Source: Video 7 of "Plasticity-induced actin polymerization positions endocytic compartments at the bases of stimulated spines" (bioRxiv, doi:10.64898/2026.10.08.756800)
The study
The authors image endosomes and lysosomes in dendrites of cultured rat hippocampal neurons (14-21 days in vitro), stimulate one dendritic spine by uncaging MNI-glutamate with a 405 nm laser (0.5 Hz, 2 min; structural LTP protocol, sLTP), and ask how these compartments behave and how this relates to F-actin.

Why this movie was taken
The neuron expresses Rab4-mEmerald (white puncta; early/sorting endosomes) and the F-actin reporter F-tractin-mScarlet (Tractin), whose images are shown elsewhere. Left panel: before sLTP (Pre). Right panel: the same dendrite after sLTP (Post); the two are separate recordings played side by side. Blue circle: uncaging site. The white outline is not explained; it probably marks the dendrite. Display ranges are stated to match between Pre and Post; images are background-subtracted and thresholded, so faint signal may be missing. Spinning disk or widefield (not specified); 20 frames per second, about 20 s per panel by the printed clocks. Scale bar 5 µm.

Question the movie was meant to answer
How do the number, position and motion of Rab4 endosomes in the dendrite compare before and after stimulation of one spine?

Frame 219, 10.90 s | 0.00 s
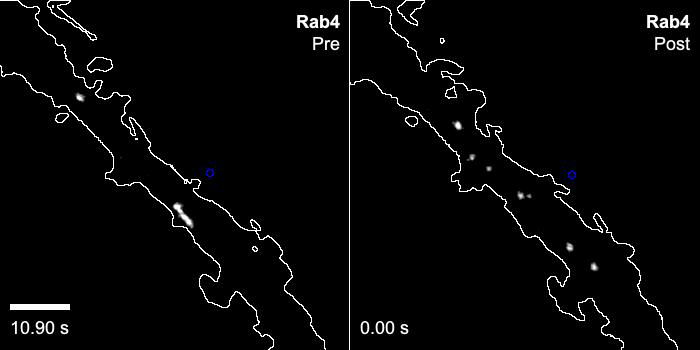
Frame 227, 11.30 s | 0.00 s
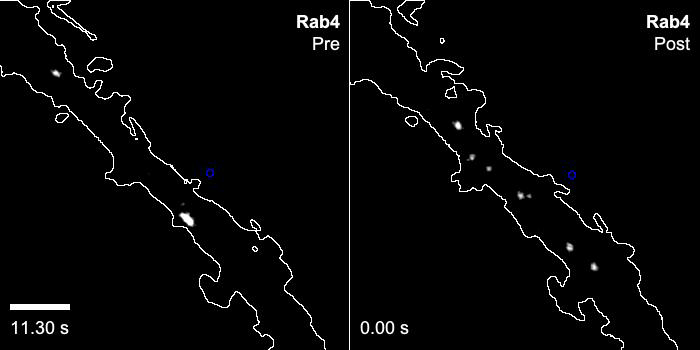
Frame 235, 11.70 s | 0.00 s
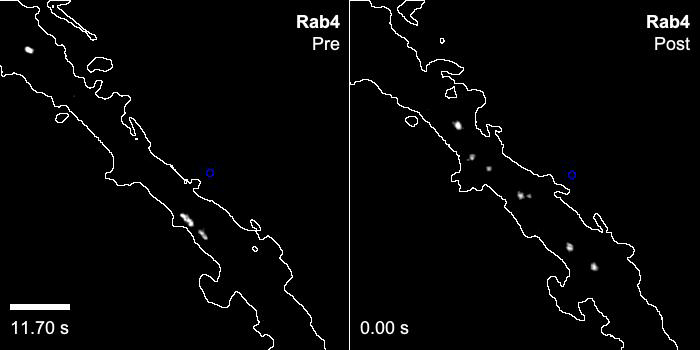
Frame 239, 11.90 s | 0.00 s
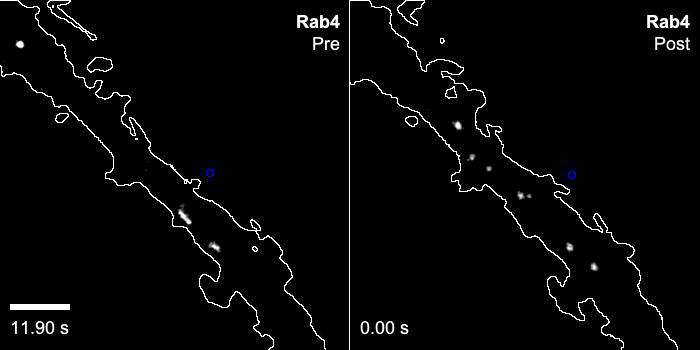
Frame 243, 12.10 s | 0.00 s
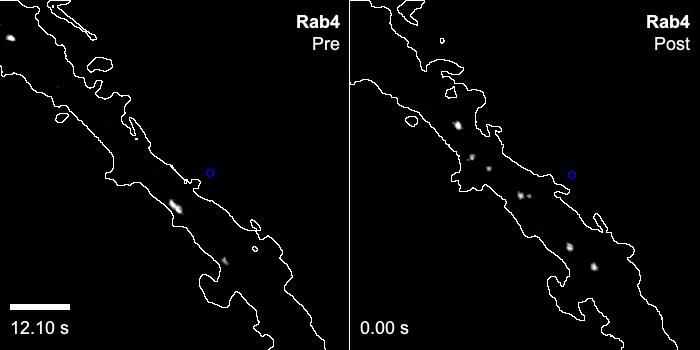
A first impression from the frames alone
Two oppositely moving Rab4 carriers meet head-on, stall together, stretch apart and run on after unequal delays. Frames: two carriers closing at about 10-12 µm/s form one two-lobed profile (10.9 s). It compacts to about 1.6 µm and hardly moves, then stretches and splits (11.6-11.9 s). The piece with the inward heading leaves first. The rod stays about 1 s in all and restarts only after its partner has gone. A third carrier keeps running meanwhile, so the stall is local. Established: dendritic microtubules have mixed polarity and can carry opposing traffic. Inference: obstruction or a brief membrane tether on one or adjacent microtubules, pulled apart by motors. A transient fusion with small exchange is not excluded because the signal saturates during overlap. Organelle collisions may be an ordinary source of pauses that needs no synaptic input.

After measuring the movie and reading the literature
Oncoming endosomes stop, then pass, in a dendrite
In one unstimulated dendrite, at one of three meetings of oncoming endosomes, the longer endosome stood still for about a second while a smaller one crawled past it and both then ran on; whether the meeting caused the stop is untested.

The test that would decide the cause could not be run: no solo carrier used this lane at this place. The repeat test came out against a general rule: the stall occurred in 1 of 3 crossings here and 0 of about 5 readable crossings in Videos 2, 6 and 9.

Before stimulation this dendrite carries few but fast Rab4 carriers, running at about 5.5-6.5 µm/s. Its kymograph shows three head-on crossings. In two, the carriers run on lanes 0.8-0.9 µm apart and neither stops at the crossing, although one halts briefly some 0.3 s after the second. In the third, at 10.9 s, a 1-µm spot and a 1.6-µm rod approach about 0.2-0.3 µm apart.

That meeting is real. The rod brakes over 0.1-0.2 s, starting just before visible contact, stands at 22.1 µm for about one second, and restarts just after the spot has left. The spot drops from about 7 µm/s to a crawl, passes the rod and regains its speed. A third carrier runs on, and no frames are duplicated.

Two parts of the first description need correction. The spot is not stalled with the rod: subtracting the rod's profile shows it advancing, with a near-stop of about 0.3 s. And nothing need stretch: rod length is nearly the same before and after, and the joint outline is that of a spot sliding over a fixed rod. There is no evidence for a tether pulled apart. Saturation hides any small exchange.

What is seen is timing and position; contact, depth, microtubules and motors are untested. Mutual hindrance is my leading reading, at about 40%. A fixed obstacle or coincident pauses are as likely: solo carriers pause three times in the same 20 s, once about 1.5 µm away, and about three crossings in Videos 2 and 9 pass without arrest at similar apparent separation. Sharing a projected lane is therefore not enough.

The paper does not describe the event. Figures 2B and S8 draw this dendrite's Pre tracks as plain active transport, and the searched text ties pausing to plasticity. The nearest paper I opened is a review stating that stationary organelles stall moving cargo, which can switch track (PMC6823667). Kiss-and-run contacts are known but slower (PMC9359993). What remains new is one clear example in which both partners were running. It is a single case of a known kind of hindrance at most.

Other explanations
1. A fixed local obstacle, microtubule end or crossing, or solo pauses that coincide with a meeting: about 40%. For: three solo pauses in the same 20 s panel (23.5 µm at 2.6-3.1 s; about 17 µm at 6.8-9.1 s; about 6 µm at 14.2-15 s), one about 1.5 µm from this place on a lane about 0.5 µm aside. Rough inference: 3 onsets in about 21 carrier-seconds give one given carrier about a 4% chance of pausing in a 0.3 s window per crossing; over about 8 crossings, chosen after the fact, that is not negligible. Against: stop and restart of both carriers fit the encounter; carriers on the neighbouring lane ran past 22 µm without stopping there.
2. Membrane tether or kiss-and-run with little exchange: about 12%. For: known for sorting endosomes (PMC9359993). Against: the spot keeps advancing, no bridge is seen, no clear transfer; reported HeLa residence times come in about 4-s steps. Saturation prevents exclusion.
3. Stretching pulled apart by motors: about 3%; superposition is enough.
4. Bounce with exchange of heading: about 3%; size and brightness classes pass through.
5. Frozen or duplicated frames: excluded (about 0%). Other or unknown: about 2%.

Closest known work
Nearest opened: PMC6823667 (passages), a review of crowding: stationary cargo, mitochondria and actin-rich regions slow or stall moving organelles, which may bypass by switching track. Same: organelle hindrance and passing in neurites. Differs: stationary obstacles, mostly axons. Left as new: one well-resolved meeting of two running dendritic Rab4 carriers.
PMC4695265 (Che et al. 2016, 'Cargos slow down when crossing stationary organelles'; seen only in that reference list; could not be opened): closest by title.
PMC9359993 (passages): Rab5/Rab11 kiss-and-run on sorting endosomes, about 4-s steps in HeLa, cargo exchange; differs in time and in lack of visible exchange here.
PMC9845747 (passages): endosome motion review; nothing found on encounters.
PMC5746200 (not opened; abstract): oppositely oriented dendritic microtubules form separate bundles.
Ten searches of open titles and abstracts found no paper on head-on stalling of two moving dendritic endosomes; full texts were not searched.

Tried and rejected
Duplicate or frozen frames: none. Stretching: rod length essentially unchanged. Repeat search with lateral-coded kymographs of Videos 1, 2, 4, 6, 9: crossings and solo pauses are visible, so the method can show a stall, but no second mutual ~1 s stop was found. Video 6 post at about 9 s is an oncoming carrier passing an already paused one. Video 9 pre at 10.2 s: one carrier runs on more slowly after the crossing, without an arrest. Automatic before/after speeds in Videos 6, 9 and partly 2 were contaminated by nearby puncta, so those crossings, and their lateral separations, rest on reading kymographs. Intensity exchange below roughly 15-20% is not measurable (saturation, focus). Same-lane solo control and pause-rate comparison: could not be run.

